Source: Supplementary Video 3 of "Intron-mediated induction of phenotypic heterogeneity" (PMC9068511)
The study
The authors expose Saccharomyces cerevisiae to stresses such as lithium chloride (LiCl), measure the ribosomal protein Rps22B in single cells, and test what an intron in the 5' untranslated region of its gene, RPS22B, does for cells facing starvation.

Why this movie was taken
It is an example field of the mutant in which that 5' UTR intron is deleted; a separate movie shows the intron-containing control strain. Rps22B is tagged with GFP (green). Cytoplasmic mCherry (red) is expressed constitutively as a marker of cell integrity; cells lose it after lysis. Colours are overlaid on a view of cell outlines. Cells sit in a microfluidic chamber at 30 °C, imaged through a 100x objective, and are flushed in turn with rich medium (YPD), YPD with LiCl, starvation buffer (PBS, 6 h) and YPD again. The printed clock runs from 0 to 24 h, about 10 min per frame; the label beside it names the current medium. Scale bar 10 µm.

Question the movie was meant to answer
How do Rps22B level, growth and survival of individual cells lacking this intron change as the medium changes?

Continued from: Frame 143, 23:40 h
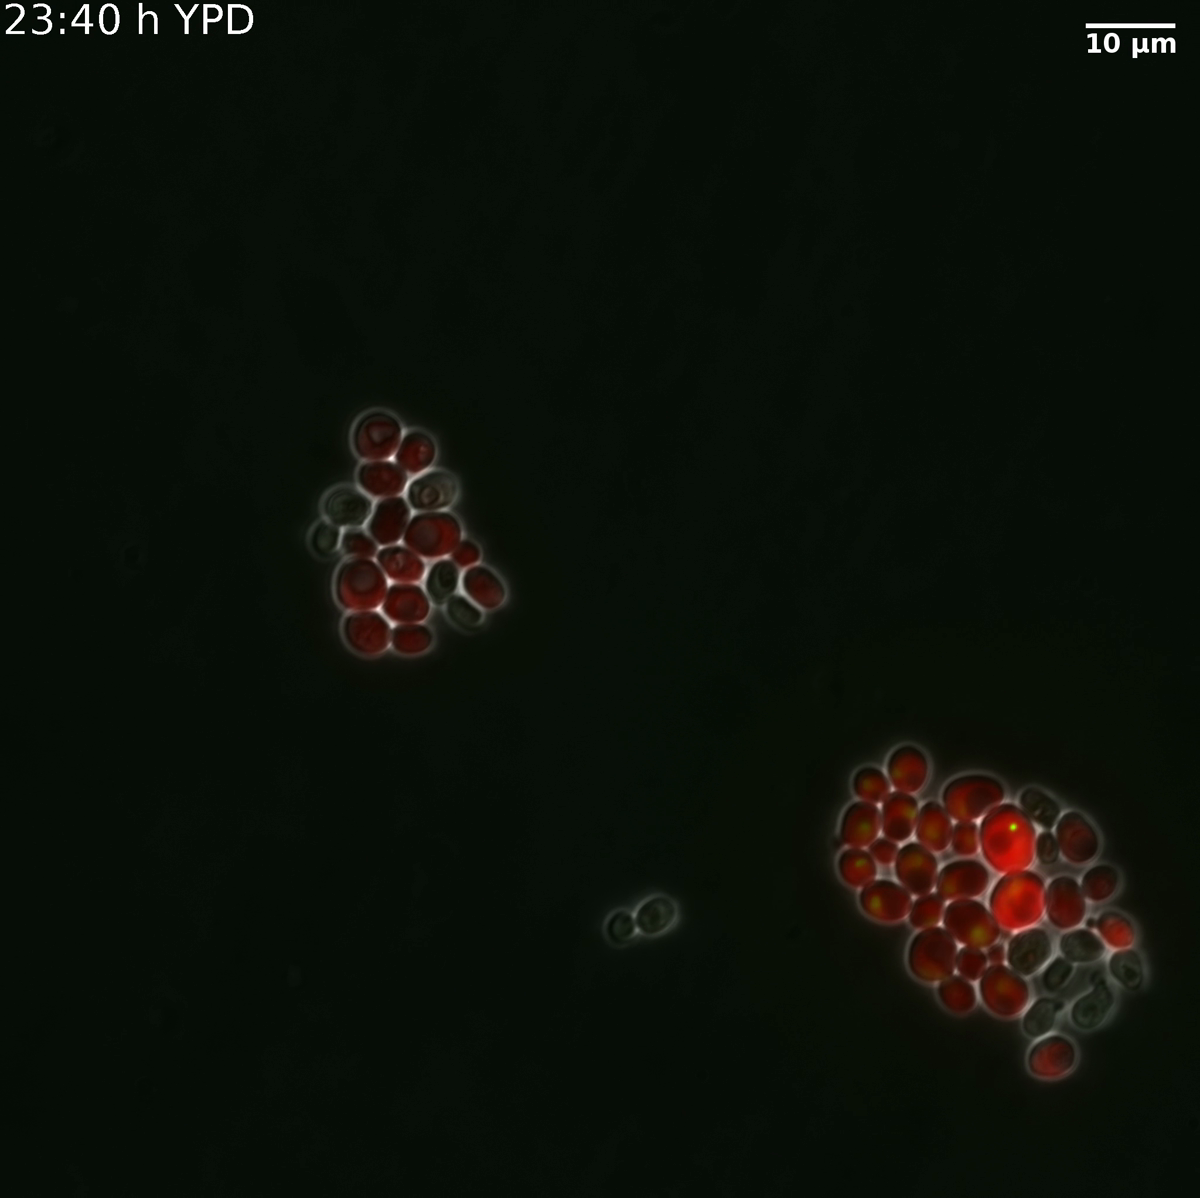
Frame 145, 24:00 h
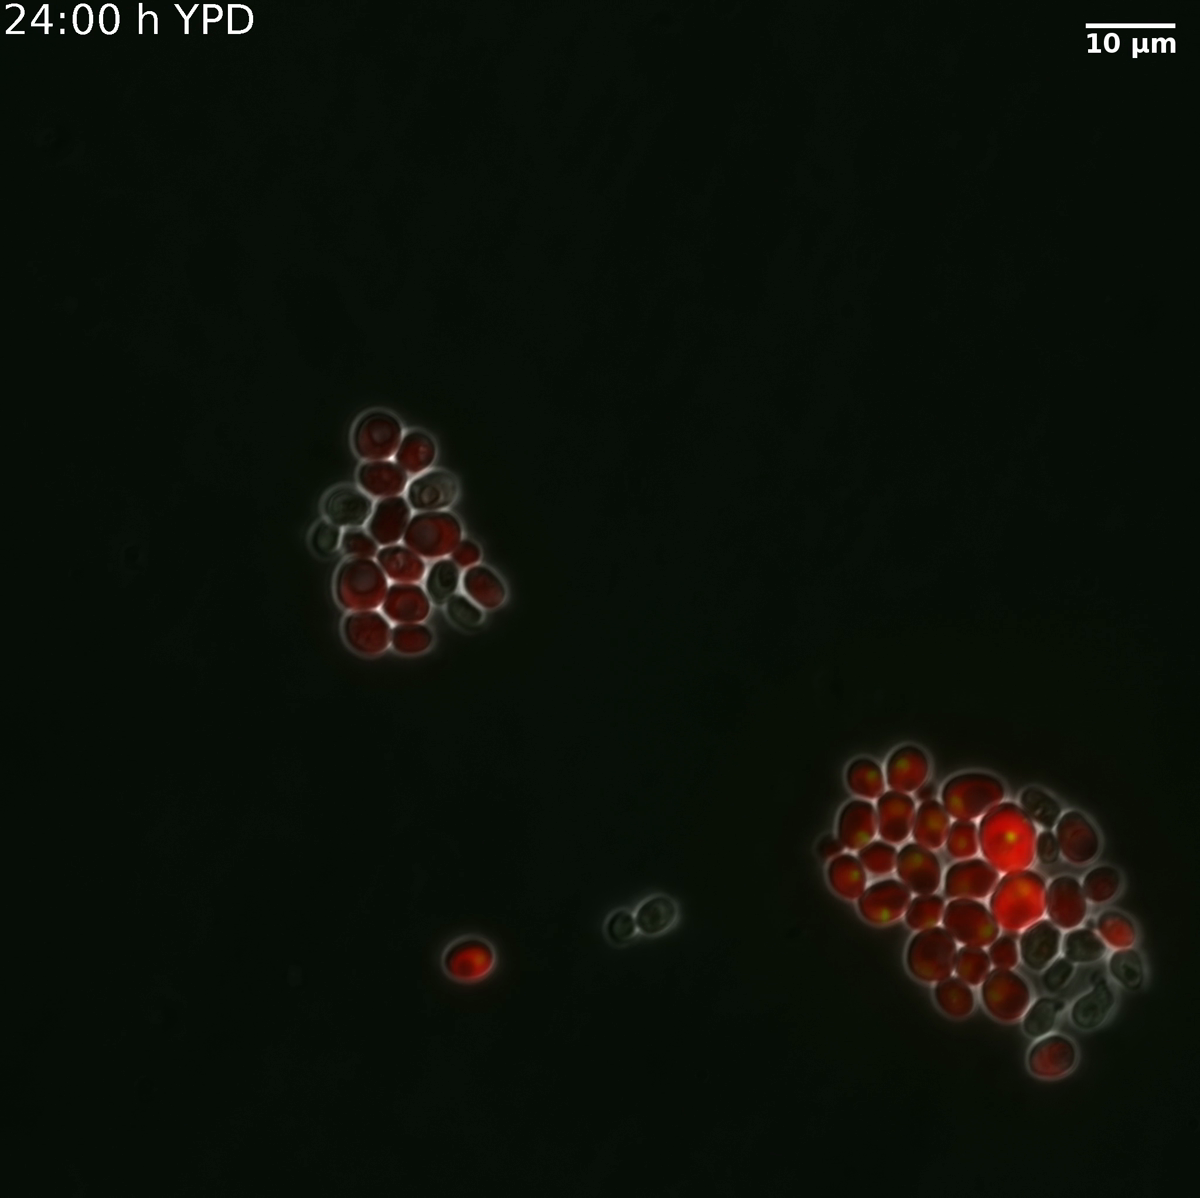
The two restarted families are still entering new division cycles twelve hours after refeeding. Two small buds stand out, one on the outer margin and one beside the cells at the tip, bringing the families to about 23 bodies. That is close to a doubling every two hours since 21:50, about the original YPD pace. Buds already present keep enlarging, and Rps22B-GFP patches persist, consistent with continued ribosome production.

The first founder and her third daughter, swollen and bright in mCherry, still lack buds more than three hours after they divided. In the daughter, the GFP dot shifts and softens, so it moves or leaves focus, and its nature remains unresolved. The upper group neither grows nor loses more cells. The bright cell that settles between the groups came with the flow, so it is not regrowth.

Overall, these mutants tolerated LiCl with little or no Rps22B decline in one group and a modest one in the other, but starvation left many dead or static and only two founders driving regrowth. That fits the idea that intron-dependent repression prepares cells for starvation, but one field cannot establish it without the intron-containing control.

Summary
These budding yeast mutants must match costly ribosome production to their food supply without the RPS22B 5' UTR intron. In YPD (until about 02:50) they doubled in roughly 110 minutes. In LiCl growth slowed to a doubling of covered area in about 170 minutes, without clear acclimation: the upper group nearly stalled while the lower family kept budding. In PBS (about 06:00) growth stopped even in cells that had already budded. Vacuoles enlarged by 07:10, and visible Rps22B-GFP had largely faded by 10:10. From about 11:30, some cells lost cytoplasmic mCherry, and several vacuoles collapsed around 12:00. Probably energy reserves and then membranes failed, but the movie measures neither.

YPD returned by 12:00, yet deaths continued; one upper-group cell emptied near 20:20–20:50. Two lower-group cells resumed budding by about 16:00–17:20, and their families reached about 23 bodies by 24:00, regaining a doubling time near two hours, with Rps22B-GFP patches present again. The upper group mostly kept mCherry but never regrew. Thus one starvation led to lysis, intact stasis or regrowth, and regrowth itself could end in arrest.

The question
The movie answers this partly. Growth and survival are clear: YPD supports rapid budding, LiCl delays it (03:00–05:50), PBS halts it (07:10–10:10), and refeeding is followed by deaths, long stasis and regrowth from only two founders (15:50–24:00). Rps22B is less clear. During LiCl the bright patches held steady in the lower group but dimmed by about a quarter in the upper one; they faded in PBS and returned mainly in growing families. In the control field, measured the same way, they dimmed by about 30% in LiCl and also faded in PBS. So the lower group fits the idea that the intron helps to lower Rps22B in LiCl, but the upper group does not separate from the control. Strong mCherry, focus, bleaching and possible acidification prevent reading total protein. The control also loses cells after starvation, so whether the missing intron worsens survival needs many fields.

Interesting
First, the two groups already differed in LiCl. The upper went from 12 to 18 bodies by 05:50, the lower family from 8 to 20. The upper later lost about five of 18 bodies yet never budded, whereas the lower lost most cells but produced all regrowth. Inherited state, hinted at by the lower family's dim mCherry even in the daughter that drifted off, or chamber position could explain this; confidence is low with two groups. Track many lineages with a translation reporter and viability dye.

Second, an Rps22B-GFP focus appeared from 13:40 and was strong by 15:10, before its cell's bud was distinct at 16:10. The foci pass through bud necks and split between mother and bud, so they are probably nuclear or nucleolar and may mark resumed ribosome assembly. Yet the lowest cell also regained a patch, lost it and never budded. Test with a nucleolar marker and quantified GFP across restarting cells.

Third, the two swollen, mCherry-bright cells are the first founder and her third daughter. They stopped budding after a division near 20:30–20:40 in which a sharp GFP dot appeared at their junction and then in the daughter, while protein kept accumulating. A faulty mitosis or aggregate-linked damage could cause this. A similar bright, swollen pair appears in the control, so it is probably not specific to the mutant. Nuclear, Whi5 and Hsp104 reporters would separate G1 arrest, mitotic failure and aggregate damage.

